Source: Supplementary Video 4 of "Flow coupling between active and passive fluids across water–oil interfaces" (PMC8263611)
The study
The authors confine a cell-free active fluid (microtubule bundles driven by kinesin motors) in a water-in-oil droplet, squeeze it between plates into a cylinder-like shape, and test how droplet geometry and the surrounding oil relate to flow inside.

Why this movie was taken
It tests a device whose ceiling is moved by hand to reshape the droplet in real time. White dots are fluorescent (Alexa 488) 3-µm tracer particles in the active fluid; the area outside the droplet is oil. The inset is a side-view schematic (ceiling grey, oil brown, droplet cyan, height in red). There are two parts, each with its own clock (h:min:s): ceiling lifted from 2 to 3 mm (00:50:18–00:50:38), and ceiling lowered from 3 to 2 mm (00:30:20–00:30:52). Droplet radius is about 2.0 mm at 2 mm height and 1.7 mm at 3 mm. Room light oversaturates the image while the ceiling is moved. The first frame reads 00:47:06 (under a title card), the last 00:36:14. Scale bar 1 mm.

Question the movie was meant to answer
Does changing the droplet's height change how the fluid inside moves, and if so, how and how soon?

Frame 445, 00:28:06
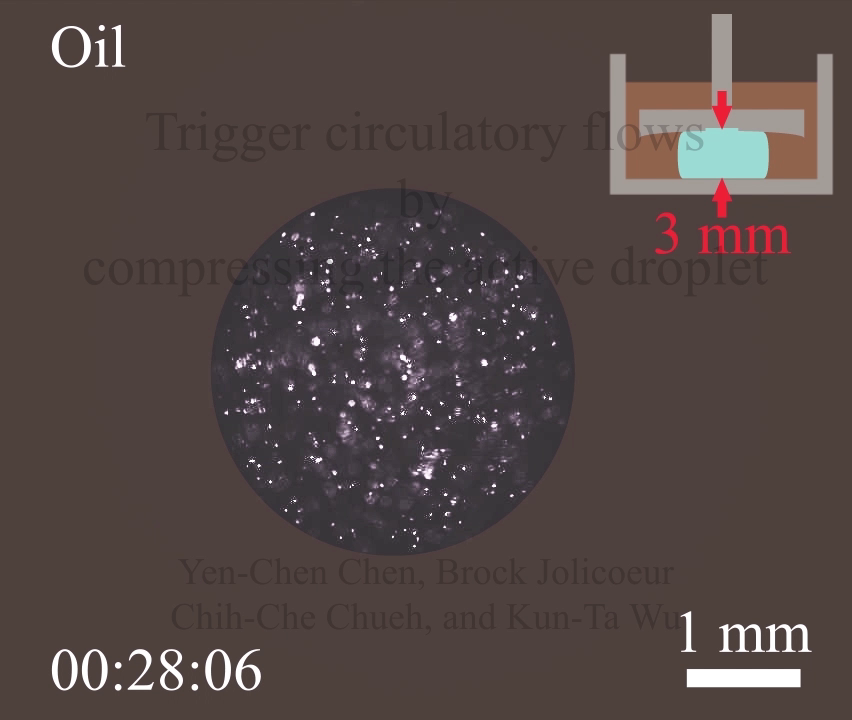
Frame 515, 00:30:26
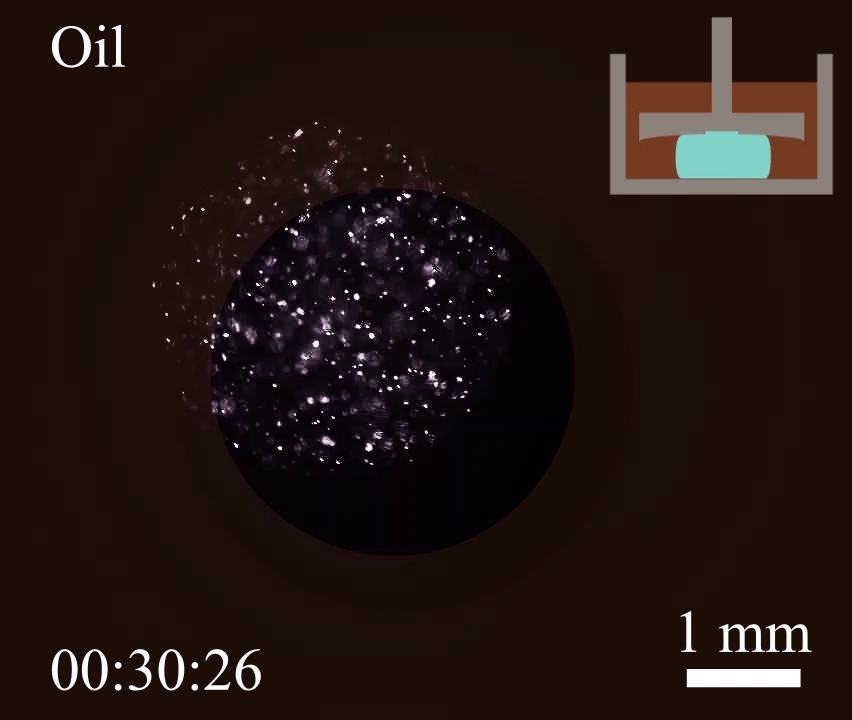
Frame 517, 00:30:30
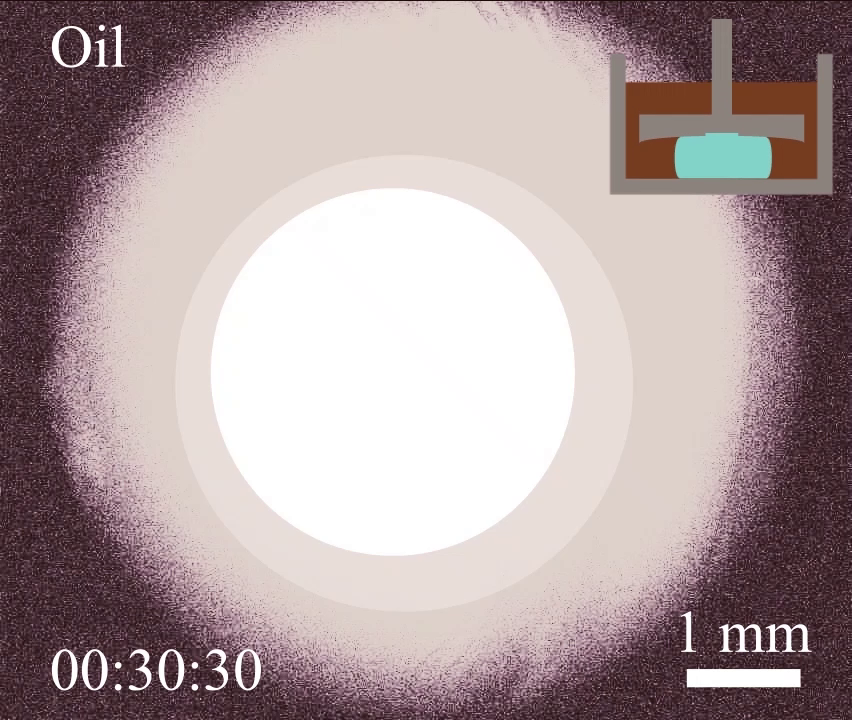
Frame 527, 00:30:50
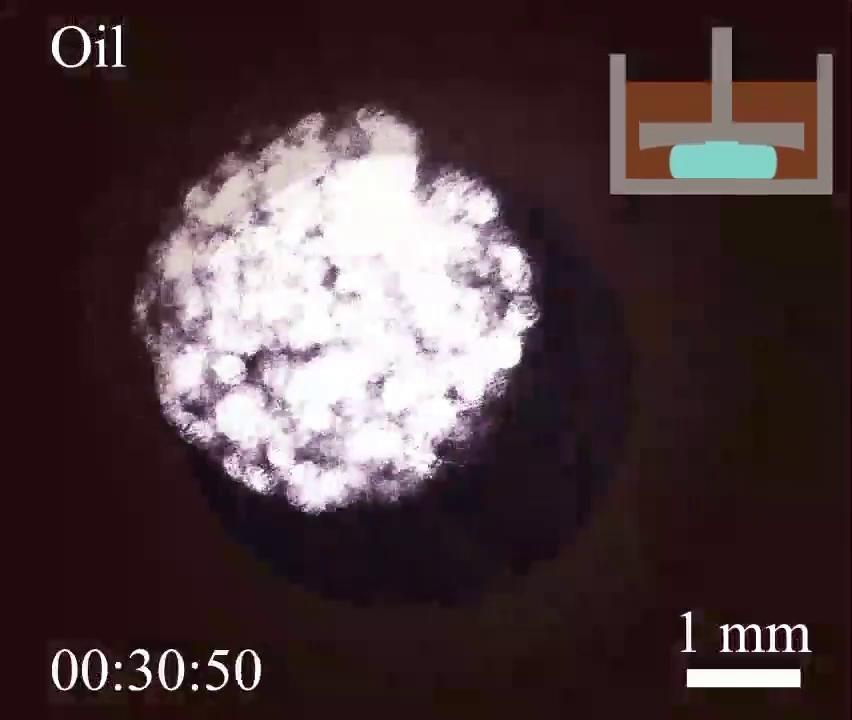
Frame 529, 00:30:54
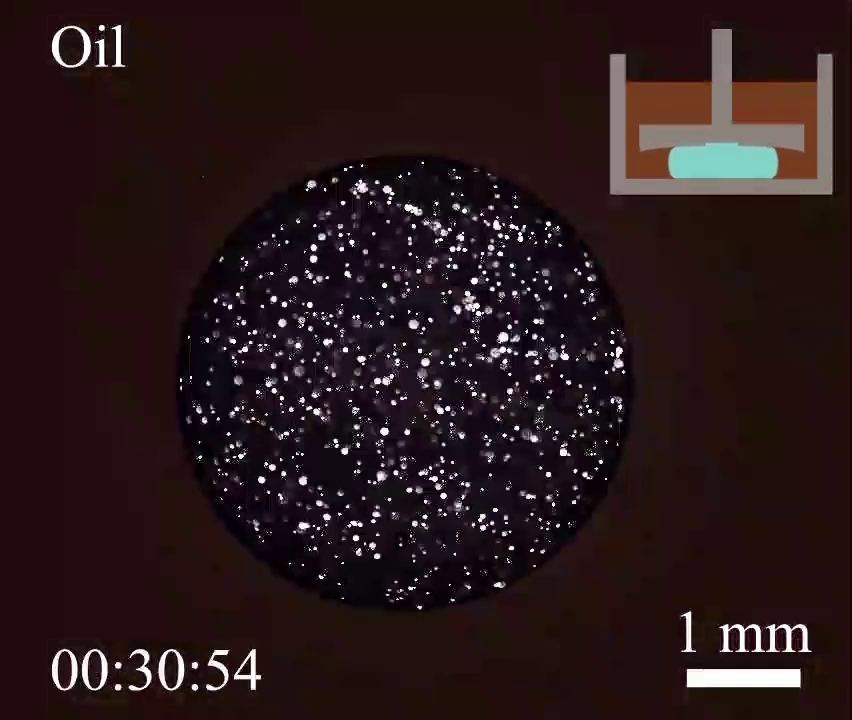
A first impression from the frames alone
Circulation builds up in the tall droplet about 50 s before compression. Tracking in the notes shows a rim drift that wavers until about 00:29:00. From about 00:29:26 to 00:30:18 it runs counterclockwise at 7–8 µm/s along most of the rim, which is the same sense and speed as after the squeeze. The schematic height is unchanged over this time. The title says compression triggers circulation, so this onset is unexplained. The network may have been maturing, or a long-lived fluctuation near a geometric threshold may have been caught by chance (inference).

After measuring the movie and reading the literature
Tall droplet already swirls before being squeezed
About a minute before the experimenters flattened this one droplet of motor-driven fluid, it was already swirling about as strongly as afterwards; the only other tall droplet filmed also swirls in bursts, though always the other way round, so a passing fluctuation is the likeliest but unproven reading.

First, what cannot be tested: there is one squeeze and one pre-squeeze swirl, and nobody can see whether it would have faded had the ceiling stayed put. Cause is therefore inference.

What is seen is firm. The movie is captioned as showing that flattening an active droplet triggers circulation, yet the tall droplet was already turning. The rim has no consistent drift until about 00:29:00, then runs counterclockwise at 8-10 µm/s with 15-18 of 18 sectors agreeing. Over the whole droplet the order parameter rises from -0.26 at 00:28:32 to 0.43 at 00:28:56, dips, and stays at 0.4-0.6 from 00:29:28. After the squeeze it averages 0.46 with the same sense. Six analysis settings agree. Drift, radial flow and shuffled frames do not reproduce it, and the lighting change comes over a minute after onset.

Is it a precursor? The only comparison at this height is the other recording, a droplet left alone after its lift. It swirls in four to seven bursts, the strongest -0.80, as strong as the pre-squeeze swirl and, depending on averaging, as long. At 2 mm the order parameter never fell below 0.33. This favours a passing fluctuation, about 60%. One measurement speaks against a simple version: none of that droplet's 81 windows is counterclockwise, so it has a fluctuating clockwise bias, not symmetric flicker, and its age and history differ. A lasting circulation setting in at 3 mm remains possible (about 22%), as the swirl rose in two steps and had not faded. Chance is also not excluded: time-shifted sectors with random signs reach this peak in 0.3% of trials, but in 4% if the bias is kept.

Other movies contain no 3-mm droplet. Non-circulating states there wander between -0.23 and 0.34 (Video 2) and -0.46 and 0.28 (Video 3, half a droplet), while circulating controls average 0.70 and 0.37.

The paper plots this run in Fig. 8f, where two-minute points turn up just before the boundary, to about 0.08, lower than my 0.2. Its text says compression triggered the flow. Figs 2 and 3 have no 3-mm droplets. The nearest other work I opened is on confined bacteria, where unsteady, reversing vortices border the steady regime.

What remains is a caution. This squeeze cannot show how soon compression starts circulation, because circulation was already there. The height effect itself stands: the swirl persisted afterwards. Whether squeezing fixes an existing handedness is untested.

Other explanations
1. Lasting circulation setting in at 3 mm (maturing network). For: two-step rise, still present at the squeeze, same sense and speed afterwards; Fig. 1d shows about an hour of build-up in one thick-oil droplet. Against: plotted 3-mm COP shows no upward trend before about 0.4 h, and the other, older tall droplet holds no steady swirl. About 22%.
2. Handling before the stated move. For: light changes at 00:30:14, 6 s before the stated start. Against: onset is 70-80 s earlier, with no drift or brightness step then; ceiling heights are set by fixed platforms. Ceiling position is not itself visible. About 8%.
3. Chance sum of unrelated local currents, or measurement artefact. Against: 0.3-0.7% in sign-random surrogates, shuffled frames <= 0.19. For: 4% and 19% when the one-sided bias is kept; one event chosen after viewing. About 10%.
The inset is a drawing and proves nothing; the edge drawn on the movie (radius about 1.63 mm) fits 3 mm.

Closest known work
PMC8263611 (opened, source) is nearest: same fluid, device and run; plots fluctuating COP at 3 mm and an upturn before the squeeze. Left as new: at 20-s resolution the droplet reaches sustained-state strength before the trigger, and the other tall droplet has clockwise bursts to -0.80.
PMC11929451 (passages opened): bacteria in cylindrical wells; beyond a critical radius a steady vortex gives way to periodic reversals, then turbulence. Same: unsteady vortex beside a steady-vortex regime set by geometry. Differs: polar swimmers, quasi-periodic, many wells; it says nematic systems show modulation without reversal.
Not opened (search openings only): PMC8452819, simulated trapped microtubules with an angular-momentum spectrum; PMC10133263, vortices in 10-100 µm microtubule-kinesin droplets; PMC12708656, simulated bistability of laminar and chaotic active-nematic flow.
Eight searches found no report of this event.

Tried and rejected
Nearest-neighbour linking: same timing, about a third of tracers linked, speeds low; replaced by ensemble correlation. Drift and radial flow as cause: rejected. Brightness step as cause: it follows onset. Pure correlation noise: rejected. My earlier statement that the pre-squeeze swirl lasts longer than any burst in the other droplet does not hold across settings: with 8-pair averaging the longest burst there is 48-56 s. A precursor unique to compression: not supported in strength or duration, though no CCW burst was seen in the other droplet. First Video 3 positive control failed on a missing frame and was rerun.

